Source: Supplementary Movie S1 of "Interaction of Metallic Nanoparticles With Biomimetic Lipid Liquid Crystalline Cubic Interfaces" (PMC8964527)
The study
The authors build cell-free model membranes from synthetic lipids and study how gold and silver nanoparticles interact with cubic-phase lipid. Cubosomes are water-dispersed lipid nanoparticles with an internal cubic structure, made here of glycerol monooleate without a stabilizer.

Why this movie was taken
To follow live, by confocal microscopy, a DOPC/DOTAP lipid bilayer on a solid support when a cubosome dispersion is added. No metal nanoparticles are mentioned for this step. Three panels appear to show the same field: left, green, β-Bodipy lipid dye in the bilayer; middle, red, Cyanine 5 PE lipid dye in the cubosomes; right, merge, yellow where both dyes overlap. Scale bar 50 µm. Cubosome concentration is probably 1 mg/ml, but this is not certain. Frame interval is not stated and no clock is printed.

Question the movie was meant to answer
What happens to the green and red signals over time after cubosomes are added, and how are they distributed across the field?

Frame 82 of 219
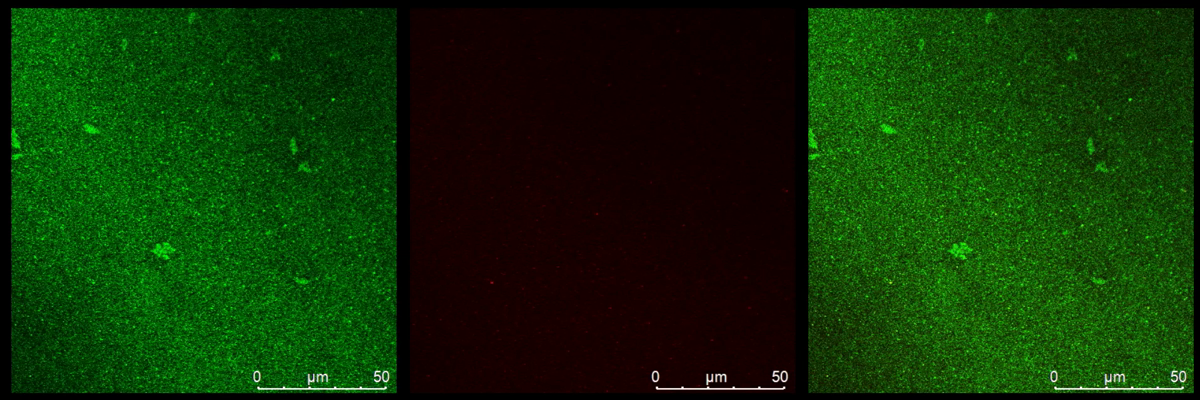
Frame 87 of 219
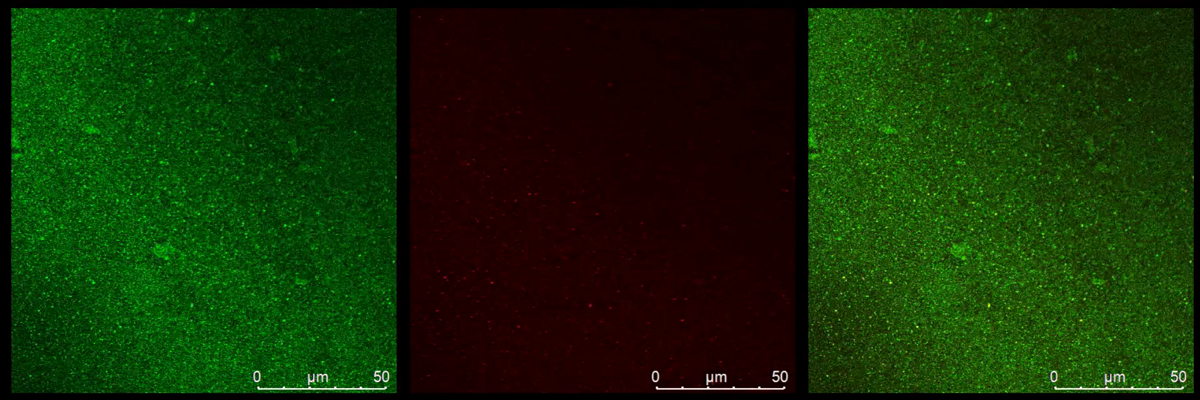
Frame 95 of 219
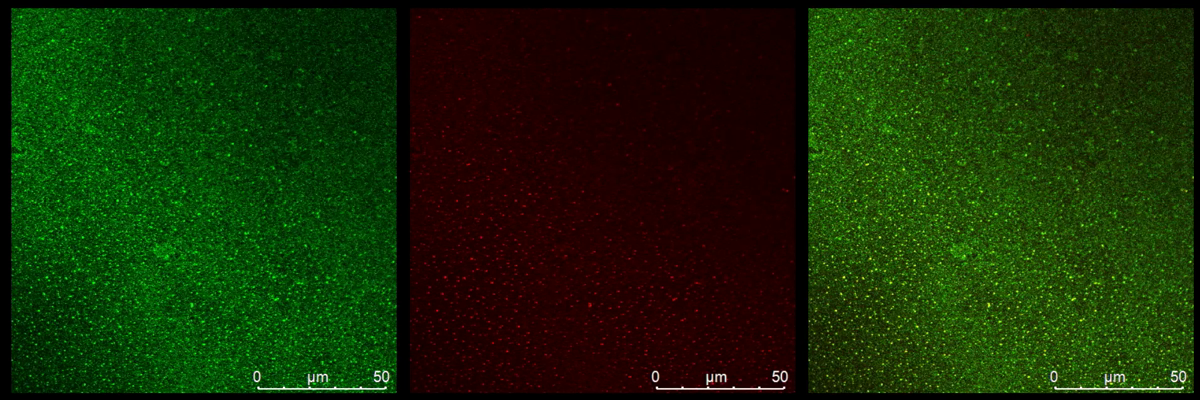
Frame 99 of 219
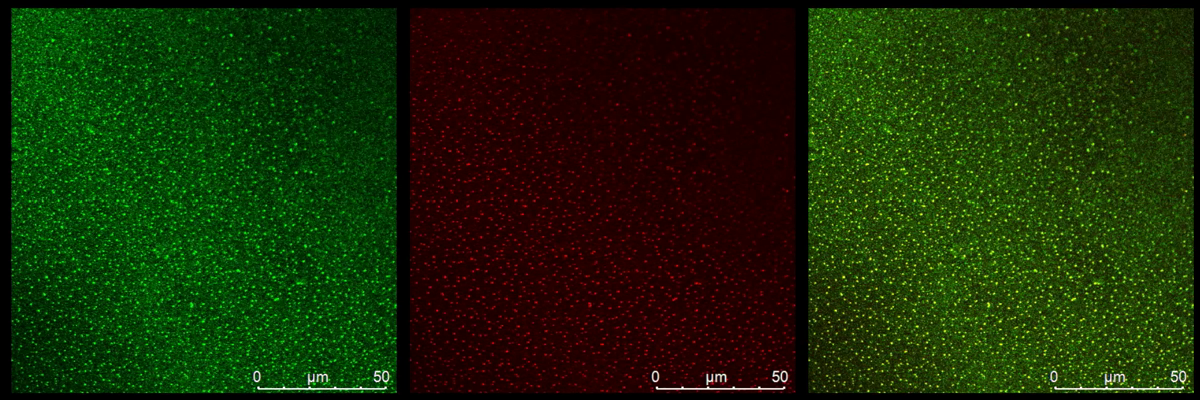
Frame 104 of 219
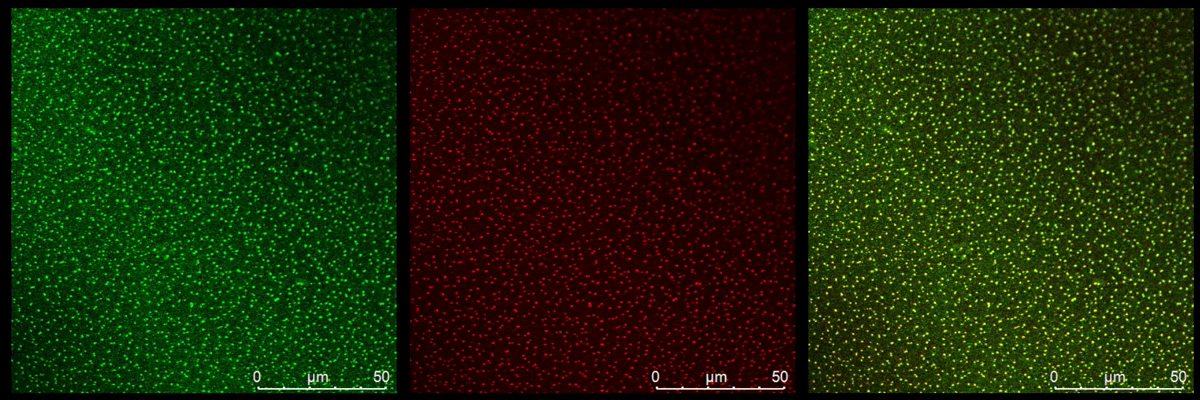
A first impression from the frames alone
Random docking gives way to an abrupt, evenly spaced array of sites that carry both lipids from the start. Frames: sparse Cyanine 5 PE points at 87-88 become dense in the lower half by 94-95 and cover nearly the whole field by 100-104, with matching β-Bodipy points. My notes found the first hundred points consistent with random placement, and the later array more even than random points of the same density and blur. Independent cubosome landing explains the first stage but not the second. Inference: a bilayer loaded with cubosome lipid becomes unstable and splits into mixed buds or droplets, with spacing set by local lipid depletion. Charge repulsion between DOTAP-rich sites or exclusion of later cubosomes around docked ones could also space them.

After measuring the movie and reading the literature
Bilayer fills with cubosome lipid, then spots grow
In two movies of lipid nanoparticles added to a flat lipid membrane, the membrane first turns red with nanoparticle lipid, the reddening stops in most places about when two-dye spots appear there, and those spots then brighten together at nearly fixed positions; they avoid close neighbours but form no regular lattice, and the cause is untested.

What cannot be settled comes first. No movie has a rinse, a cubosome-free control, bleaching recovery or a clock, so the mechanism is inferred from two compressed movies. The early points are too few to show that placement switched from random to even, so that part of the reader's title is not demonstrated.

What is seen: the flat green bilayer turns evenly red, a few points appear, and within about four scans points in both dyes fill the field. Counts go from 875 at frame 91 to 1634 at 99 and 1844 at 111, then hardly rise. Green and red appear together, at early points too.

The points are not a lattice. Random particles through the same blur and detector already look even (Clark-Evans 1.20-1.29). The real points at 103-111 are a little more so (1.34-1.35), with too few neighbours out to about 2 µm and few double-bright points, but no preferred distance. At frame 219 even that difference is gone. Video2 shows a similar excess (1.25 against 1.11-1.14).

I then divided both movies into tiles. In Movie S1 the red film between sites slows to under half its earlier rate at local spot onset in 64 of 64 tiles, while total red still rises in all 64. In Video2 it slows in 28 of 36, and 16 of 36 fail the joint test. Break and onset times correlate across tiles (0.64 and 0.91). But film level at onset varies between Video2 tiles, so a common saturation level is not shown, and arrival direction confounds the link. Green between sites falls below 0.6 of its start in 64 of 64 tiles of Movie S1 and 0 of 36 of Video2, which ends early.

Sites grow gradually: 1684 of 1844 brighten by over 1.2 times after frame 111, and only 27 of 1813 gain half their rise in one scan. Of 143 bright spots at scan 91, 42 are gone at 111, against 3.8% of 1225 over an equal interval from scan 99.

My inference is that a lipid-loaded bilayer takes up less, and a nearly fixed set of mixed sites then collects the rest. Film nucleation and seeding by docked cubosomes remain open. Direct repulsion between 0.26 µm particles fits poorly with a micrometre-scale exclusion, though a role for charge is not excluded.

The paper reports the red film before the spots and calls them self-avoiding; its Figs 3, 4, 6, 7, S10 and S11 were viewed. PMC6776645 already describes saturation, longer-lived cubosomes and uptake of bilayer dye. What remains is the field-wide timing and the measured spacing: a new case of a known kind.

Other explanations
1. Intact cubosomes spaced by direct charge repulsion (paper's view), as the whole story: about 20%. For: opposite charges; soft exclusion is present. Against: cubosomes are about 0.26 µm, exclusion is equivalent to about 1.6 µm (main) and 2.6-2.9 µm (Video2); 1684/1844 sites keep growing with only 54/1728 new. Depletion of DOTAP around docked particles is untested.

2. Loaded bilayer changes cubosome fate, no film instability: about 40%, a version of the best explanation. Early dockers fuse and spread; later ones persist and exchange lipid. For: described in PMC6776645; film comes first; 42 of 143 bright spots at scan 91 are gone at 111, against 3.8% of 1225 spots over an equal interval from 99. Against: few new sites after 103 while red still rises. In Video2, 53% of 76 early bright spots match final sites (shifted control 14%), with no matched later control.

3. Nucleation or budding of an overloaded film, spacing set by depletion (first reader): about 30%. For: local levelling, graded growth, loss of some early spots. Against: no spacing peak, no resolved depletion halo, no common film level in Video2, and 90% of sites stay put but their seeds are below resolution.

4. Blur and detector make points look even: explains most of the raw evenness (1.20-1.29 of 1.34, and all of it at frame 219), not the low doublet fraction or the 4-6 px deficit at 103/111. About 10% as the full account of spacing.

5. Focus or codec: explains within-scan sharpening; sites stay registered (90% within 1.5 px, 111 to 219). Under 5%.

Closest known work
Nearest: PMC6776645 (opened), monoolein cubosomes on supported bilayers by TIRF. Same: early cubosomes fuse into the bilayer; with continued adsorption the bilayer saturates, attached cubosomes last longer, green bilayer dye accumulates in the monoolein domain while red cubosome dye enters the bilayer. It cites earlier work with a bilayer saturated at about 72% cubosome components. Left as new here: only the field-wide timing (film uptake slowing at local spot onset, graded growth at nearly fixed number) and the spacing measured against blurred random points. The passages read show neither; its supplementary figure 12 was not seen.

PMC8964527 (source, opened): film-first order and self-avoiding spots stated; mechanism given as docking plus repulsion.

PMC12590531 (opened by keyword): cell membranes saturated with cubosome lipid; no array in passages read.

PMC2943900 (abstract only): simulated triglyceride blisters in bilayers; an analogy only.

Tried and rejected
First matched simulation used too broad a blur (1.6 px) and overstated random evenness; repeated with blur from spot profiles. Random-to-even switch: untestable with Clark-Evans at early density. Depletion halo: only a dip explicable by neighbour exclusion or display ringing. Window number variance: only slightly below blurred random, raised early by the front. A common saturation level: not supported in Video2. Green drain as a general feature: 0/36 tiles in Video2, so limited to Movie S1. Diagonal line in Video2 as a barrier: not tested, later frames cross it. Early points on pre-existing green puncta: weak excess only (about 4-6 against 2.7). One script failed on memory; Video2 redone in a check.

